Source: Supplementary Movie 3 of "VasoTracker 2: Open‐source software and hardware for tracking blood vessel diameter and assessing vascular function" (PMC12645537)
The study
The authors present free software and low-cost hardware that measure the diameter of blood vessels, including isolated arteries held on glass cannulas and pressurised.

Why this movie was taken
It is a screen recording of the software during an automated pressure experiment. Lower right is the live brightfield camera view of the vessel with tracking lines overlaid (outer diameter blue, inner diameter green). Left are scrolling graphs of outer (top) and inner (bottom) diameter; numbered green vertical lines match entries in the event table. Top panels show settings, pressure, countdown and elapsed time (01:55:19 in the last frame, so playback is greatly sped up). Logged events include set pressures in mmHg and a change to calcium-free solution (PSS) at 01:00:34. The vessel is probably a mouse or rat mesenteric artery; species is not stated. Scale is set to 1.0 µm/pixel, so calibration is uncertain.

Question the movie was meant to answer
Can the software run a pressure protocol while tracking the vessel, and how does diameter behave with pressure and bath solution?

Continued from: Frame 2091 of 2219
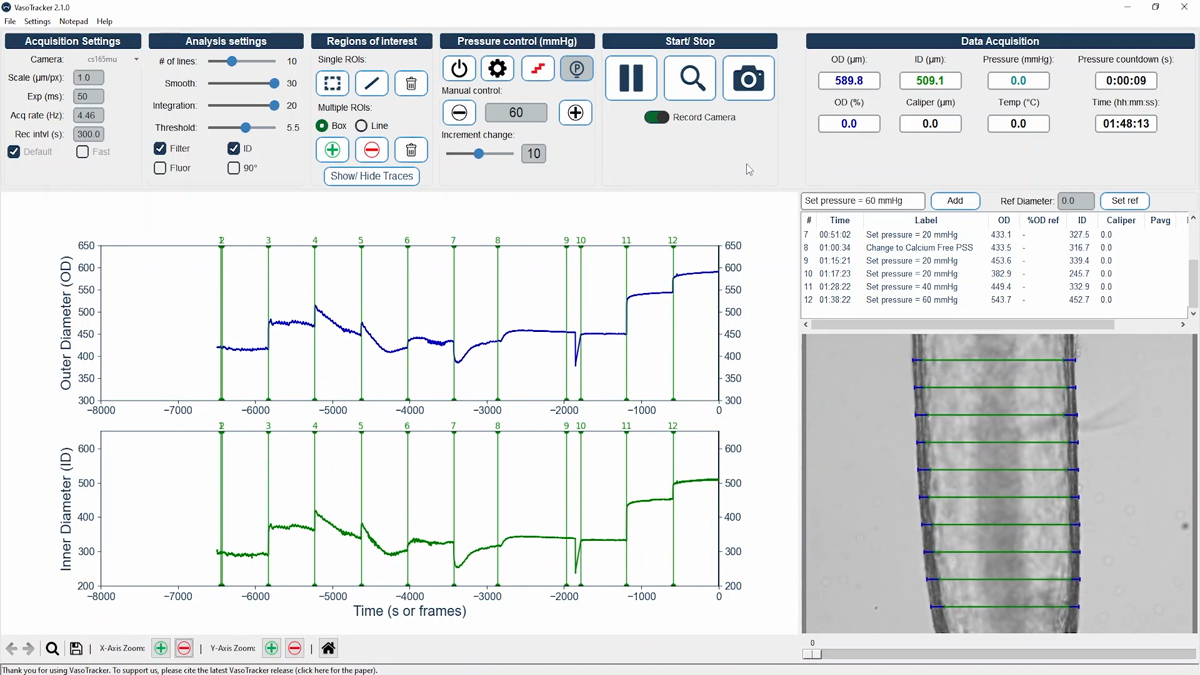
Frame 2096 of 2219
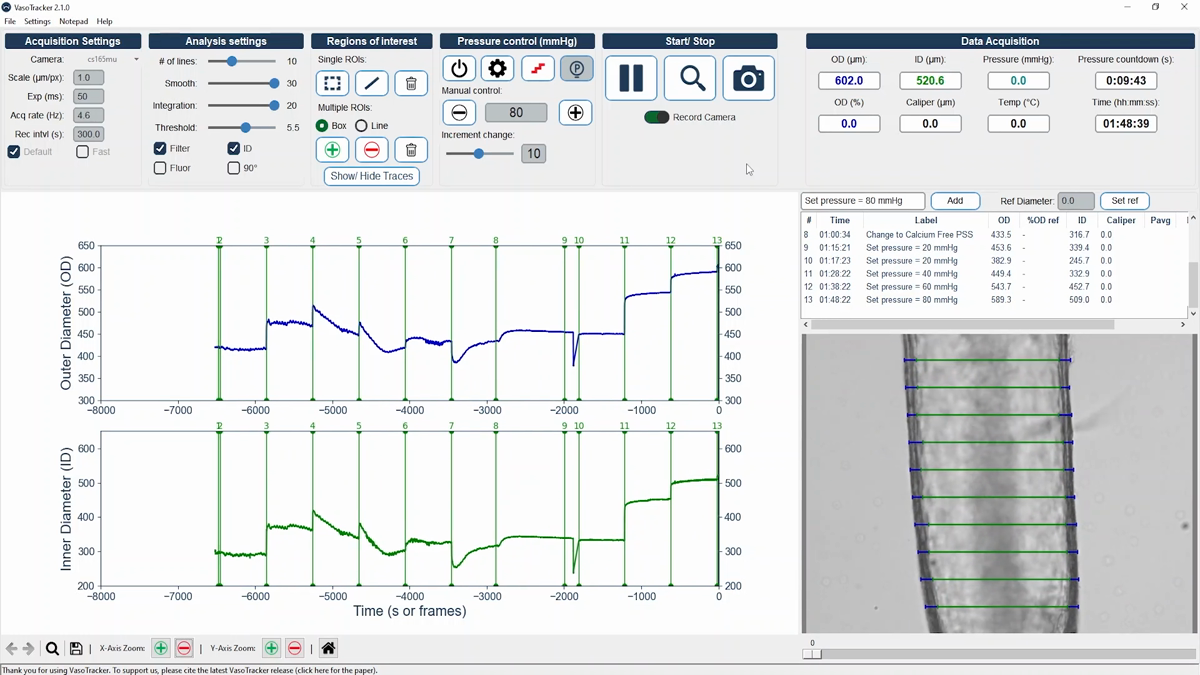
The calcium-depleted artery has stiffened sharply, giving little ground when 80 mmHg is commanded at 1:48:22. Its lumen grows from 509.0 to 518.1 µm within 4 s and to 520.6 µm by 1:48:39. That is a 2.3% gain, against just under 10% and 31% over similar times at the previous two steps. Collagen is probably now mostly straightened and carrying much of the added load, although an incomplete pressure rise cannot be excluded. If 80 mmHg is real, mean wall stress rises from about 51 to 68 kPa.

With calcium, this step stretched the lumen by about 13%, probably because tone had kept the artery narrow, where its matrix is more compliant. Whether it narrows again at 80 mmHg is untested so soon.

Calculated wall area jumps 9%, then settles about 4% above its pre-step value, so edge tracking is probably unreliable here. The segment also shifts sideways, perhaps bowing as pressure lengthens it between fixed cannulas.

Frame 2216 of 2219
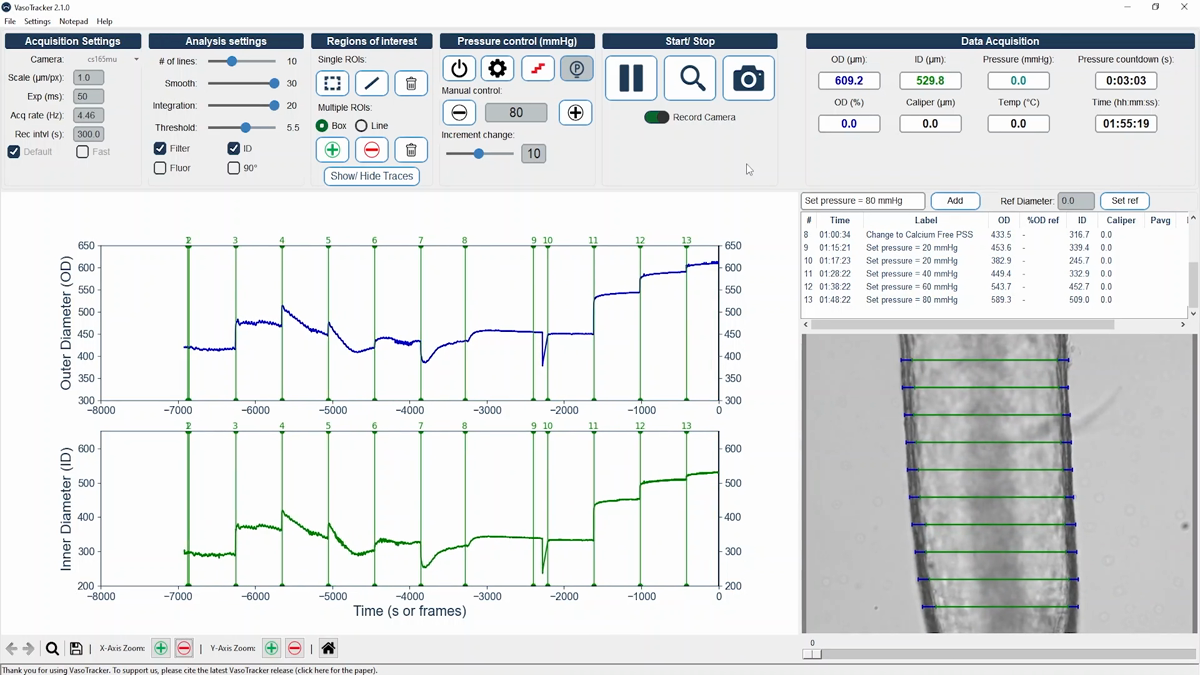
The calcium-depleted artery does not constrict at a set 80 mmHg, answering the question left open last time. Its lumen creeps from 520.6 to 524.2 µm in the first 67 s, then ever more slowly to 529.8 µm by 1:55:19. This decelerating, unreversed widening fits viscoelastic creep in a wall whose load is probably carried largely by collagen.

With calcium, the artery narrowed from about 380 to 294.5 µm over a similar time. It is now about 80% wider than that, extending the gap from 15% at 20 mmHg, 26% at 40 and 51% at 60. Active smooth muscle force therefore probably grew with pressure, as expected of a myogenic response. If the pressures are true, tone held mean wall stress near 28 kPa, against about 71 kPa now.

Matrix softening and the 0.0 pressure readout remain caveats. The recording closes with 3 min left in this hold, so no 100 mmHg passive reference is seen.

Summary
This small artery balances distending pressure with passive elastin and collagen plus calcium-dependent smooth muscle force. With calcium, its lumen stayed near 290 µm at a set 20 mmHg. At 40 mmHg it peaked near 380 µm, then ended at about 360 µm. After the 60 mmHg step (21:02), it narrowed from about 419 to 337 µm. At 80 mmHg (from 31:02), it narrowed from about 380 to 291 µm, the strongest myogenic constriction, then reopened to 304 µm. At 100 mmHg (from 41:02), it rose slowly to about 335 µm and then held near 327 µm.

Returning to 20 mmHg (51:02) caused recoil to 254 µm, then delayed reopening to 316 µm. Calcium-free solution (logged 1:00:34) dilated it, after almost a minute's lag, to about 344 µm, revealing residual tone. A collapse near 1:17, probably pressure loss, interrupted the second protocol, which was restarted. The calcium-depleted lumen then reached 453, 509 and 530 µm at 40, 60 and 80 mmHg without constricting; smaller successive gains suggest collagen took up load.

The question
The movie answers this partly. The software clearly tracks both diameters through ten-minute automated steps, with regular logged changes. With calcium, the artery distends and then constricts at 60 and 80 mmHg (frames 711, 986, 1261); without calcium, it distends and creeps outward (1736, 1911, 2216). At 80 mmHg the calcium-free lumen is about 80% wider, so smooth muscle tone very probably limited the earlier diameters. The constricted lumen was about 66% of its calcium-free width at 60 mmHg and 56% at 80, within the 50–80% of passive diameter reported for myogenic tone in resistance arteries (PMC8339585).

Actual pressure is unverified because the readout stays at 0.0. The second protocol was restarted (1556) and ends before 100 mmHg. Some inner edges were drawn within the wall during constriction at 80 mmHg, and wall edges were again less reliable near 1:48 (2096). This is one artery, and matrix softening was not controlled for.

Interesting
First, calculated wall stress was similar late in the 60 and 80 mmHg holds (about 25 and 26–28 kPa), then rose to about 41 kPa at 100. The muscle may regulate wall stress until its force nears a limit; whether stress or strain is sensed is unresolved in other arteries too (PMC8339585). Confidence is low to moderate, partly because wall thickness was underestimated in places. Test with verified pressures, finer steps and simultaneous calcium imaging.

Second, after the drop to 20 mmHg, the lumen kept narrowing for about a minute, to 254 µm, before reopening. Tone may outlast the stretch through slow calcium decline or continued myosin phosphorylation, while slow viscoelastic recoil adds to the narrowing. Retained tone is fairly likely; its mechanism is unknown. Measure calcium and myosin phosphorylation during the drop, with and without Rho-kinase inhibition.

Third, small diameter fluctuations seen with calcium largely disappeared in calcium-free solution. At 40 mmHg the inner and outer diameters moved together in nearly the ratio a conserved wall requires, so these were probably real diameter changes, whereas the small lumen wobble left without calcium at 40 and 60 mmHg did not follow the outer diameter and is probably tracking noise. They had already shrunk to less than half during reopening at 20 mmHg, before calcium was removed. They may reflect uncoordinated smooth muscle calcium activity that rises with tone, but pressure ripple could contribute. Confidence is low to moderate. Compare fluctuations with calcium signals and recorded pressure, then restore calcium to see whether they return.

